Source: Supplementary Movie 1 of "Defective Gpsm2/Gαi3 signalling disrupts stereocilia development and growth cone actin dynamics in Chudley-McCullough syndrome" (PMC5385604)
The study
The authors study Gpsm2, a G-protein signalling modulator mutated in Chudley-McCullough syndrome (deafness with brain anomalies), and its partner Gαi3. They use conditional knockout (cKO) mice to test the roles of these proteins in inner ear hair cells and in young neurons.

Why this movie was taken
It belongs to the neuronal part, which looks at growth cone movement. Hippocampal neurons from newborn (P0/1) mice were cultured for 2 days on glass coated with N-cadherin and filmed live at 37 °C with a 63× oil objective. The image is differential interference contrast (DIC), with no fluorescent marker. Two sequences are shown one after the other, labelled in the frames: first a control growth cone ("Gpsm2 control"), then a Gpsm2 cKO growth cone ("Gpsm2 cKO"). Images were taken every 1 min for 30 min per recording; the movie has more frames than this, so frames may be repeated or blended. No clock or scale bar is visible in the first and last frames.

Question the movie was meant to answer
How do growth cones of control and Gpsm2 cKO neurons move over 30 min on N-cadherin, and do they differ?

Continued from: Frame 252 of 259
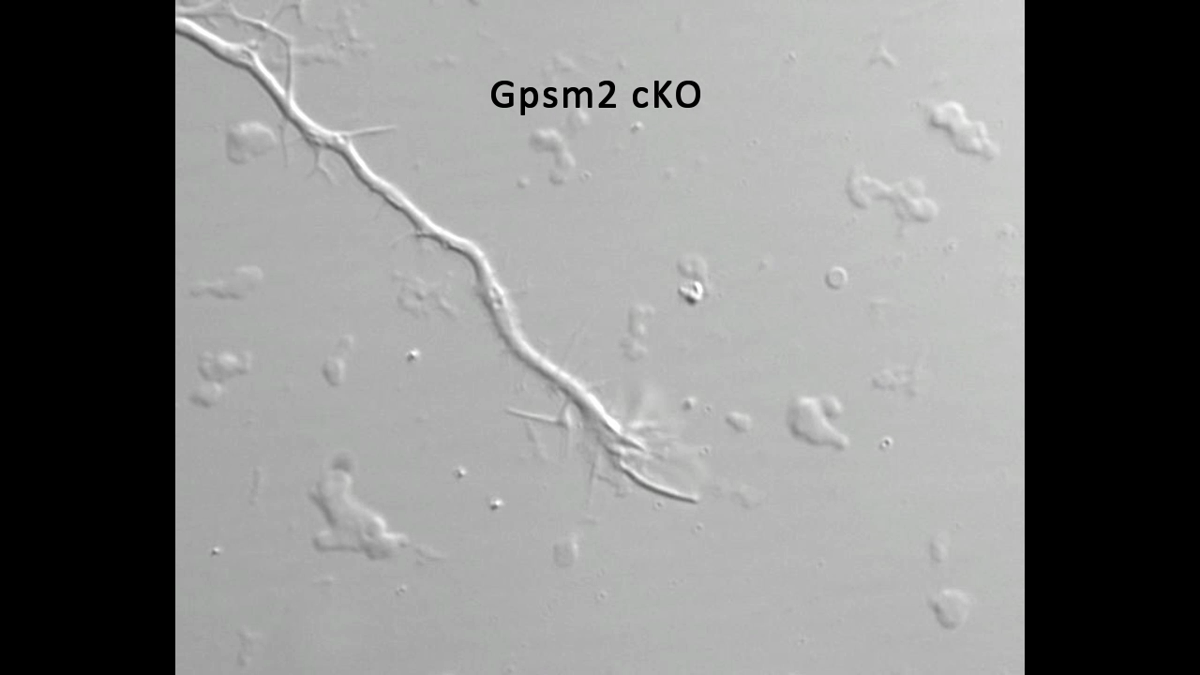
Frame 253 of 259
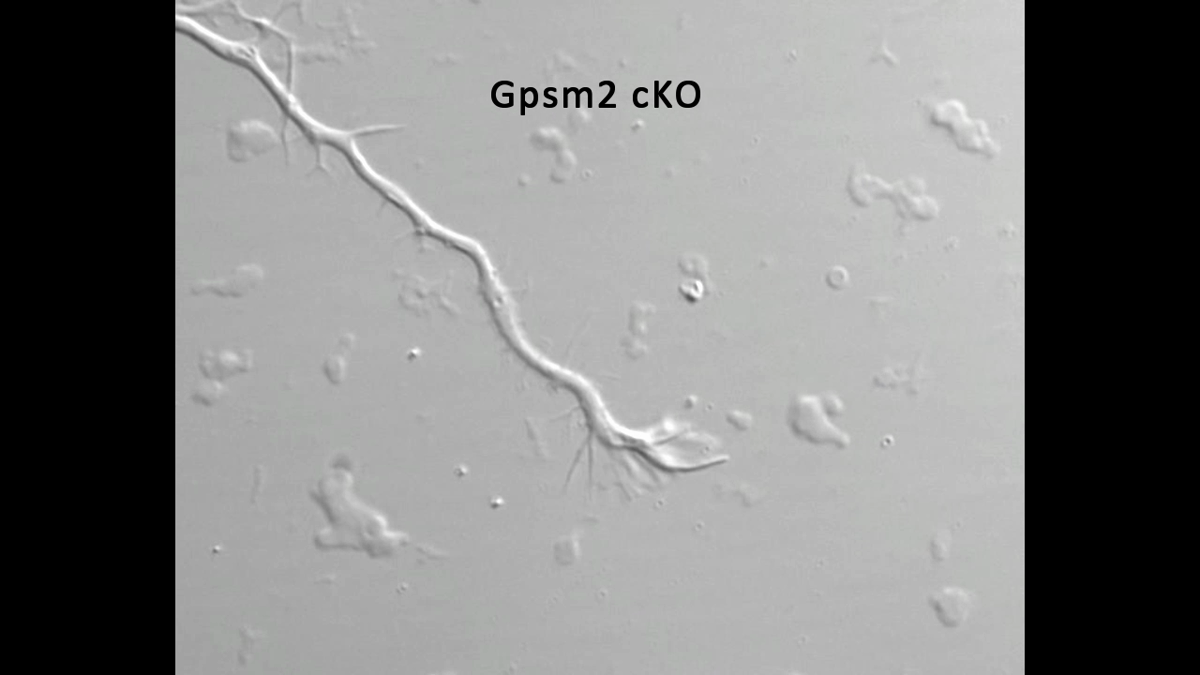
The Gpsm2 cKO neuron swings its growing tip sideways within about a minute. The nearly straight distal rod now bends sharply just behind the cone, and its thick core reaches a little farther along the new course. Veil between two ribs is now clearly flat, and the long border rib has curved the other way. Anchored veil on that flank has probably pulled the tip round, with organelles and perhaps microtubules entering behind it. The blurred, lifted flank has become a smaller, sharper fold, probably by settling or contracting.

On the opposite side, the long arm of the forked side process is gone, with only faint threads left near its base, while slender straight filopodia and a fan of fine ribs radiate from the outside of the bend. The fork's adhesion was therefore reversible; it either detached or was resorbed. One straight filopodium that already stood beside the cone keeps its place while the rod bends past it, so it is probably still anchored.

The cells are imaged once a minute, so this is one ordinary, if large, step; the order of events inside that minute is not visible. The straight course in the last note was not a settled choice.

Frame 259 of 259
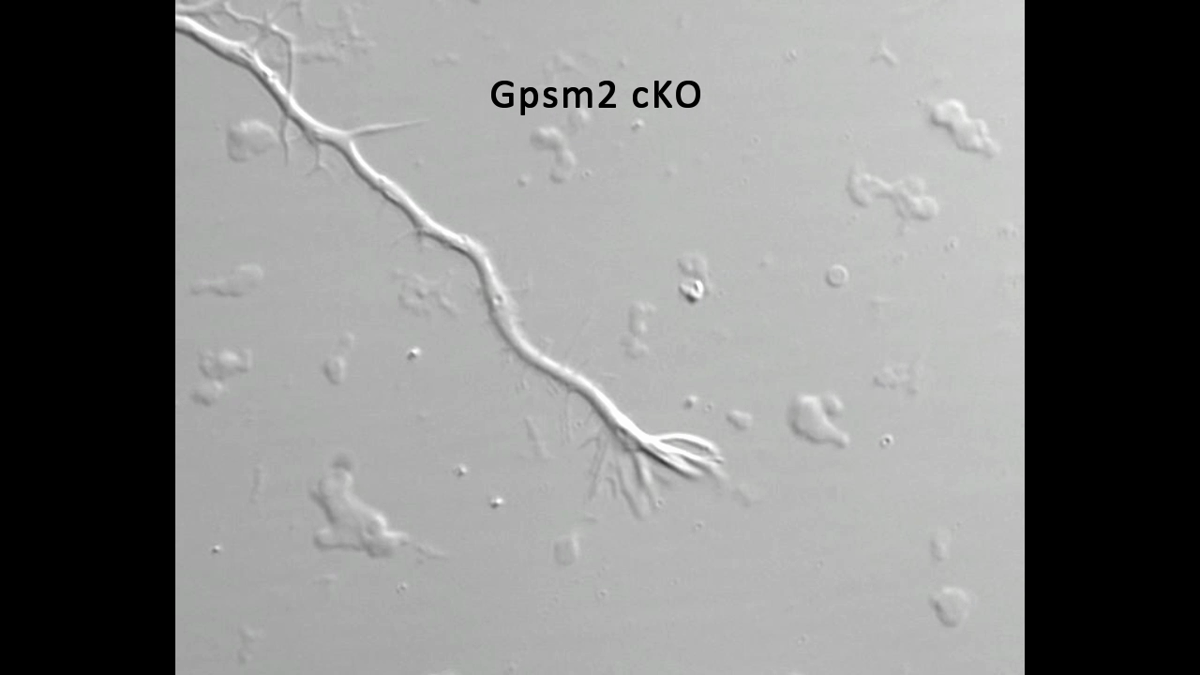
The Gpsm2 cKO neuron straightens its new segment while its cone folds with little forward gain. Within about a minute the sharp distal bend opens into a nearly straight rod that shifts toward the inside of the curve, past where the straight rod lay before the swing, consistent with tension from the adherent cone, the shaft or both. Of the long filopodia outside the bend, one has gone, perhaps releasing the rod, while another keeps its tip in place as its base is carried along, which suggests an adhesion at its tip. The flat veil has gathered into several thick, converging ridges, probably as contraction outpaced adhesion, but their tips hold the front. Meanwhile, stouter ribs fan out on the outer flank, and a side process farther back lengthens, so protrusion continues.

Both neurons show motile cones that spread, fold and consolidate. The cKO cone seems to lose veil more broadly and redirect more often, but one cell per genotype cannot attribute that to Gpsm2.

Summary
A growth cone extends a neurite by spreading actin-rich veil over N-cadherin, pulling on its adhesions, and letting its core fill the captured ground. Actin flow, clutch coupling and microtubule entry are inferred, since DIC shows only shape. Each one-minute image is held for about 4.3 movie frames; 31 images show the control and 30 the cKO.

The control cone began as a ragged veil around a granular core. It drew out smooth shaft and turned by 8 min, folded and re-spread its flanks, and opened a broad, fringed fan well ahead by 24 min (frame 103). Its front then slowed while its rear flanks thinned to bare a little more shaft. Adherent filopodia marked its former margin.

The cKO cone spread, then folded one flank by 8 min (frame 167), with no clear advance. It filled explored ground by 15 min, then gained ground and bunched into a knot beyond a turned shaft by 23 min (frame 233). It advanced further and redirected repeatedly. By the end its shaft had straightened, and thick ridges held the front (frame 259).

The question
Partly. Both cones cycle through spreading, folding and consolidation, and both gain ground. The control front advances steadily for 24 min while usually keeping a front veil (frames 1–103), then slows. The cKO gains almost nothing for 8 min and little by 15 min, then most of its advance comes at 15–27 min (frames 200–252). If the magnifications match, its net advance is no smaller than the control's. Without Gpsm2, this neuron can still protrude, adhere and advance, so the movie shows no block of outgrowth.

The steadiness differs more than the distance. The cKO twice lost about a third of its outlined cone and distal shaft within a minute (frames 180–184 and 205–210); the control never lost more than about an eighth. Some of that loss may be membrane lifted out of focus. The cKO also redirects more often.

A difference in veil persistence is suggested but not established: there is one cone per genotype and no visible scale. The starting states and shaft thicknesses also differ. Actin flow and N-cadherin coupling cannot be read here.

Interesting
1. *Filopodia left behind may guide re-spreading.* As control veil withdrew, ribs stayed as straight filopodia, and veil later returned around one (frames 69–103). They may be adhesive tracks. The remnants are clear; guidance is a guess. Image actin and N-cadherin, sever single filopodia by laser, and see where veil returns.

2. *New shaft can be re-routed within minutes.* The cKO core forked, then its distal shaft bent in one one-minute step and straightened in the next (frames 233–259), while one filopodium beside it kept its tip in place. Tension may reposition shaft before adhesions fix it. Re-routing is clear; its cause is unknown. Label microtubules, measure traction, and cut filopodia outside the bend.

3. *Flanks often fold out of step.* In both neurons one flank could fold while other margin stayed spread, and the cKO sometimes folded broadly. Contraction may be controlled locally, with Gpsm2 possibly limiting its spread. Local folding is clear; Gpsm2's part is speculative. Measure flank correlation across many cones with actin and myosin reporters, low-dose myosin inhibition and Gpsm2 rescue.

